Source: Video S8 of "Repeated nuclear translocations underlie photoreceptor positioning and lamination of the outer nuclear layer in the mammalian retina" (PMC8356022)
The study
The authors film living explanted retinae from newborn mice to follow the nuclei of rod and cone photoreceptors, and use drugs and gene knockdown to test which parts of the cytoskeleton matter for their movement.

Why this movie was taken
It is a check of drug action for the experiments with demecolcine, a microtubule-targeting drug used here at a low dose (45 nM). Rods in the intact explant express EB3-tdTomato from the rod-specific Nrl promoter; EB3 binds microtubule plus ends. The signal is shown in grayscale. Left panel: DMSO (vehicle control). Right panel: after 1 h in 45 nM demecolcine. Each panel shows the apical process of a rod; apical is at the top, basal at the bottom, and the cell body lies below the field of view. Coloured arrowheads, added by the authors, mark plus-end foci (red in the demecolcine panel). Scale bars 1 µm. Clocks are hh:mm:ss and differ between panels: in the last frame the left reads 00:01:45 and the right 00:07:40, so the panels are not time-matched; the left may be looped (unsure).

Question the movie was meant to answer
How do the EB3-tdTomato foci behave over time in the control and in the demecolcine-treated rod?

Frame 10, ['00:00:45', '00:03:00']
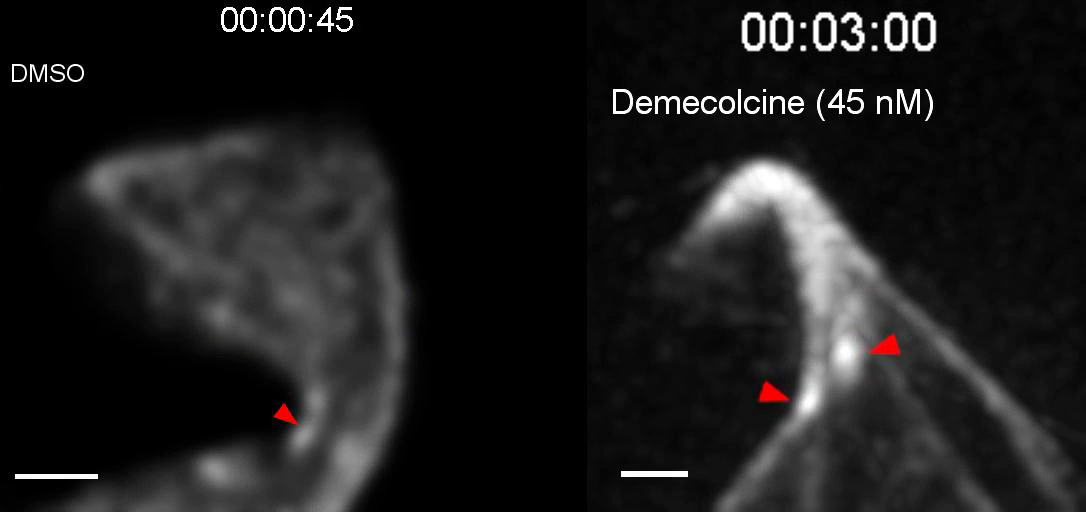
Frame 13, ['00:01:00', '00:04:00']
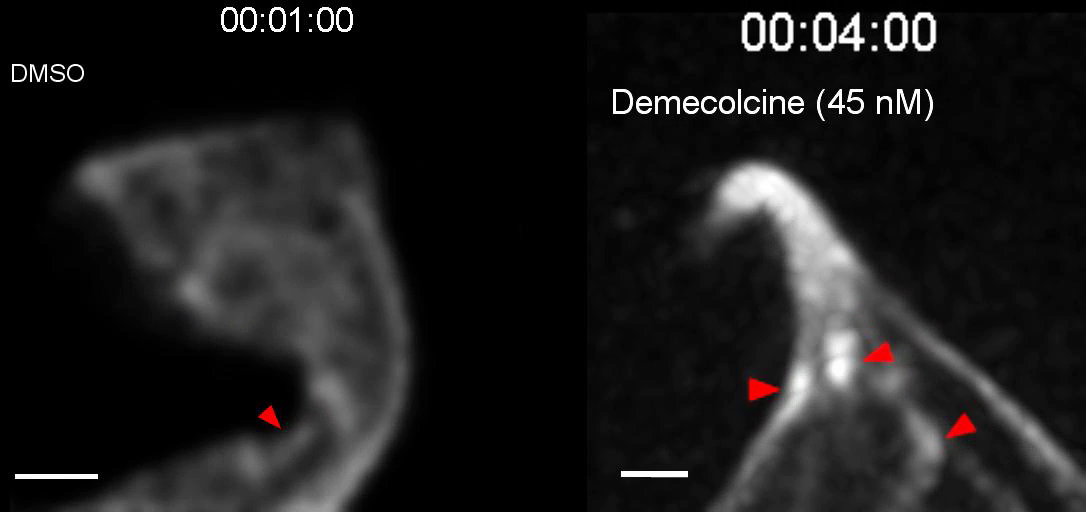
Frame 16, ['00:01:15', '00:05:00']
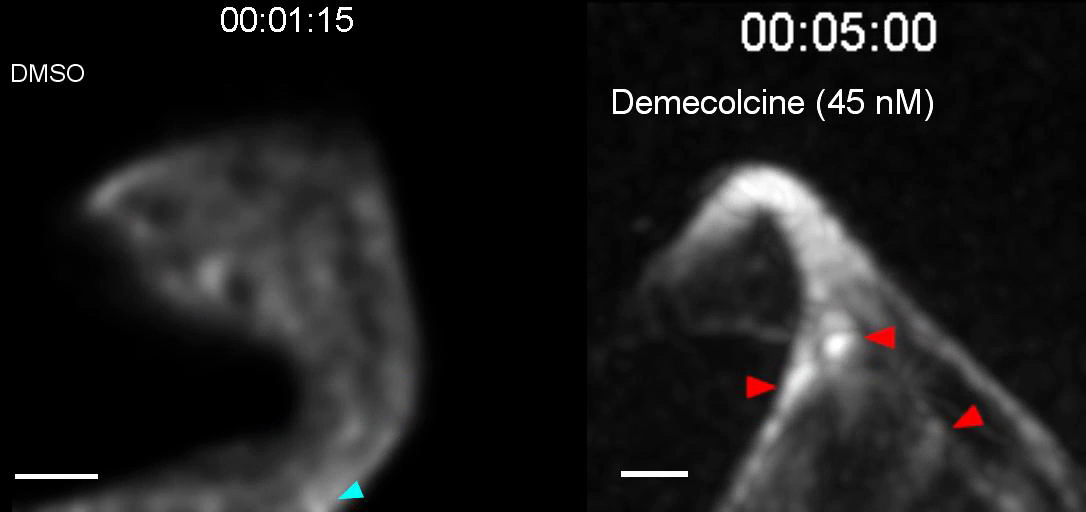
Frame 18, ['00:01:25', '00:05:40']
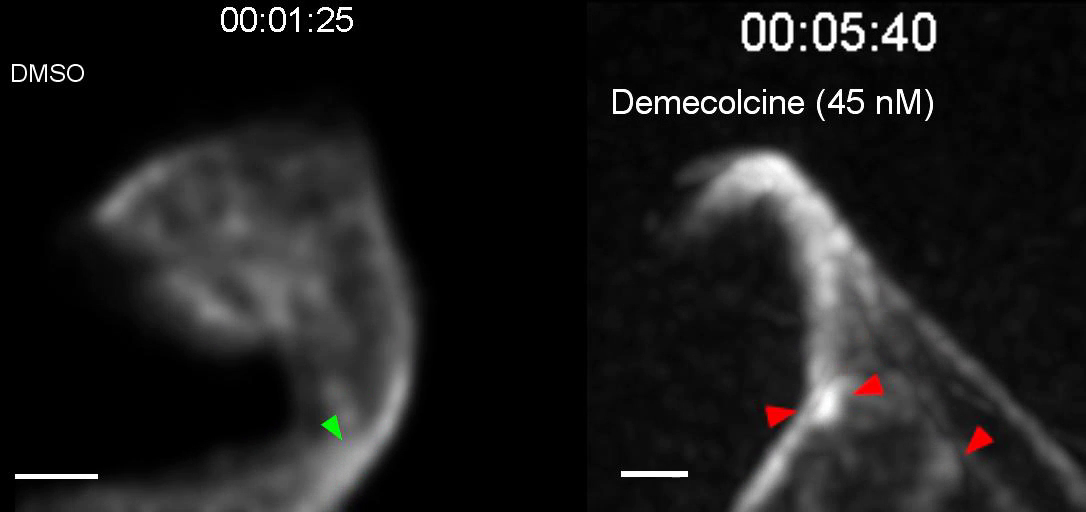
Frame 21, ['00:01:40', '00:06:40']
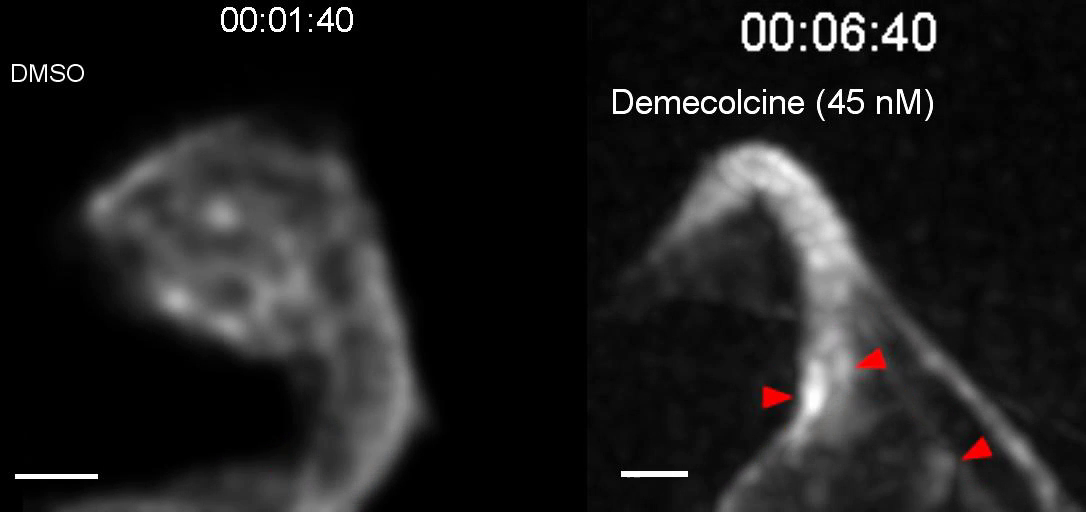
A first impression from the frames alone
Diverging EB3 strands outline a dome, possibly a microtubule cage over a rounded body such as the apical pole of the nucleus. Seen: from about 4:00 the persistent foci sit at the apex of a rounded, darker region. The outer strand bounds it on one side. An arched strand bearing the basal focus bounds it on the other, by eye roughly 2 µm across. The flanking strands keep splaying basally to about 4 µm apart near the field edge. The arc at 2:20 and the third focus lie on this contour. The notes treat them separately, as a curled microtubule and a focus. Established: microtubules often form a cage around nuclei, and neuronal nuclei can send a narrow pole into the leading process. Inference: the foci may be stalled ends or overlaps held where the array meets a rounded body. If that body is the nucleus, the movie includes the nucleus-microtubule contact zone, which matters for how force reaches the nucleus. A mitochondrion, a swelling of the process or simple divergence of strands could look the same.

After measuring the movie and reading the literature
EB3 strands splay over a dome-like region
In one drug-treated young rod cell, microtubule strands open like a fork over a dimmer rounded area, possibly the top of the cell body, resembling an arrangement the authors already describe around rod nuclei; nothing in the movie labels the nucleus.

The test that would decide this finding, a nuclear and membrane label in a z-stack of the same rod, is not in the movie. What follows concerns one cell.

A young rod has an apical process filled with microtubules, which the paper says grow from a centrosome at its tip. The first reader saw strands below the persistent EB3 foci of the demecolcine-treated rod spread over a rounded darker area, and asked whether this is a microtubule cage over the nucleus.

The pattern is partly there. Two bright strands spread from about 4.1 µm at mid-height to 4.4-5.2 µm near the field edge, with dimmer inner strands about 1.5-2 µm apart. The inner strand that carries the basal focus turns outward and then back inward in 7 of 9 frames of the stated interval, against 2 of 15 frames outside it. Averaged frames agree. Other measurements are less kind. A circle fit finds no more of a closed outline than in early frames without a dome, and the interior is dim, not empty, at 25-46 grey levels against 11-13 outside. Frame 12, the most striking, has a different display scaling. Dim regions up to about 1.5 µm are also found in the control process.

The neck with its foci and the dome contour shift together, opposite to the apical tip. That fits foci riding on a body, but equally foci and contour belonging to the same strands.

The source paper supplies the likely explanation. It describes EB3-labelled bundles wrapping the nucleus as 'the perinuclear fork', and 2 of 3 rods in Fig 2A-B show a narrow bundle dividing over a dim ovoid without drug. S8 resembles the top of that fork. Against it, the S8 legend puts somata out of view, and the arch is missing early and late in the movie. The strands may merely be opening towards a nucleus further down.

I hold the fork or soma-shoulder reading at about 0.6, including about 0.3 that the arch follows the nuclear pole. Simple divergence is the main rival (0.27). Sizes need caution, since strands are only 0.23-0.30 µm wide and the 5 s and 20 s clocks do not match the Methods' 15 s. Neither of two other EB3 movies frames a dome.

Microtubules around a rod nucleus are already in the source paper, and nucleus-coupled perinuclear tracks are known in granule cells (PMC11310688). Only the place of arrested foci relative to the nucleus would be new, and it is untested. Interest is low.

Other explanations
1) Simple divergence of strands in a widening process, nucleus below the field, with one curved or curled microtubule making the arch (about 0.27). For: the legend; straight strands in frames 1-6 and 24. Against: arch in 7 of 9 frames of the interval, 160 s.
2) A mitochondrion, vesicle or plain gap between strands (about 0.08). For: in the DMSO cell a blob detector returns dim regions up to about 1.4-1.5 µm across in 5 of 5 frames tested with maxima 1.2-1.54 µm; it does not separate organelles from gaps between filaments. This overturns my first, by-eye view that control holes are all well under 1 µm. Against: still smaller than the whole enclosed area, but close to the 1.5-2 µm between inner strands.
3) Strands at different depths overlapping, or focus shift, as sole cause (about 0.05; may contribute anyway). For: Methods describe xyzt stacks with 1 µm steps and slice or projection is not stated for S8.
4) Display artefact: rejected as sole cause; only frame 12 is rescaled, and 7 other frames score as arches.

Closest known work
PMC8356022 (source, opened): nearest. Same cell type and EB3 label, microtubules wrapping the rod nucleus; differs in being untreated and in not describing S8 this way. What is left as new is only where arrested foci sit relative to the nucleus, and that is untested.
PMC11310688 (opened, passages): perinuclear microtubule tracks coupled to the nucleus by Nesprin-2 in migrating mouse cerebellar granule cells; different neuron, no demecolcine in the passages read.
PMC3465324 (opened, passages): LINC complexes position cone nuclei, with a dynein model; no EB3 or fork imaging in the passages read.
PMC9818799 and PMC5331215 (opened by word search only): no passage on a microtubule cage around the nucleus.

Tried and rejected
Circle fit for a closed dome: equal scores with and without a visible dome, so it neither supports nor excludes one; an earlier version printed nothing. Row-threshold separation was unstable early and sometimes picked inner strands. My first draft said the arch starts at frame 8 and so the interval was wrong; the automatic trace favours the reader's interval, so that correction is withdrawn. My by-eye claim on control hole size is withdrawn. Scale check: outer-strand width median 0.30 µm, 5th percentile 0.23 µm, below what I calculate for two-photon imaging at NA 0.95 (about 0.36 µm, established formula). With the clock mismatch this suggests deconvolution, undescribed acquisition or a wrong bar, so all sizes are cautious. Searches for a photoreceptor microtubule cage found only the source.

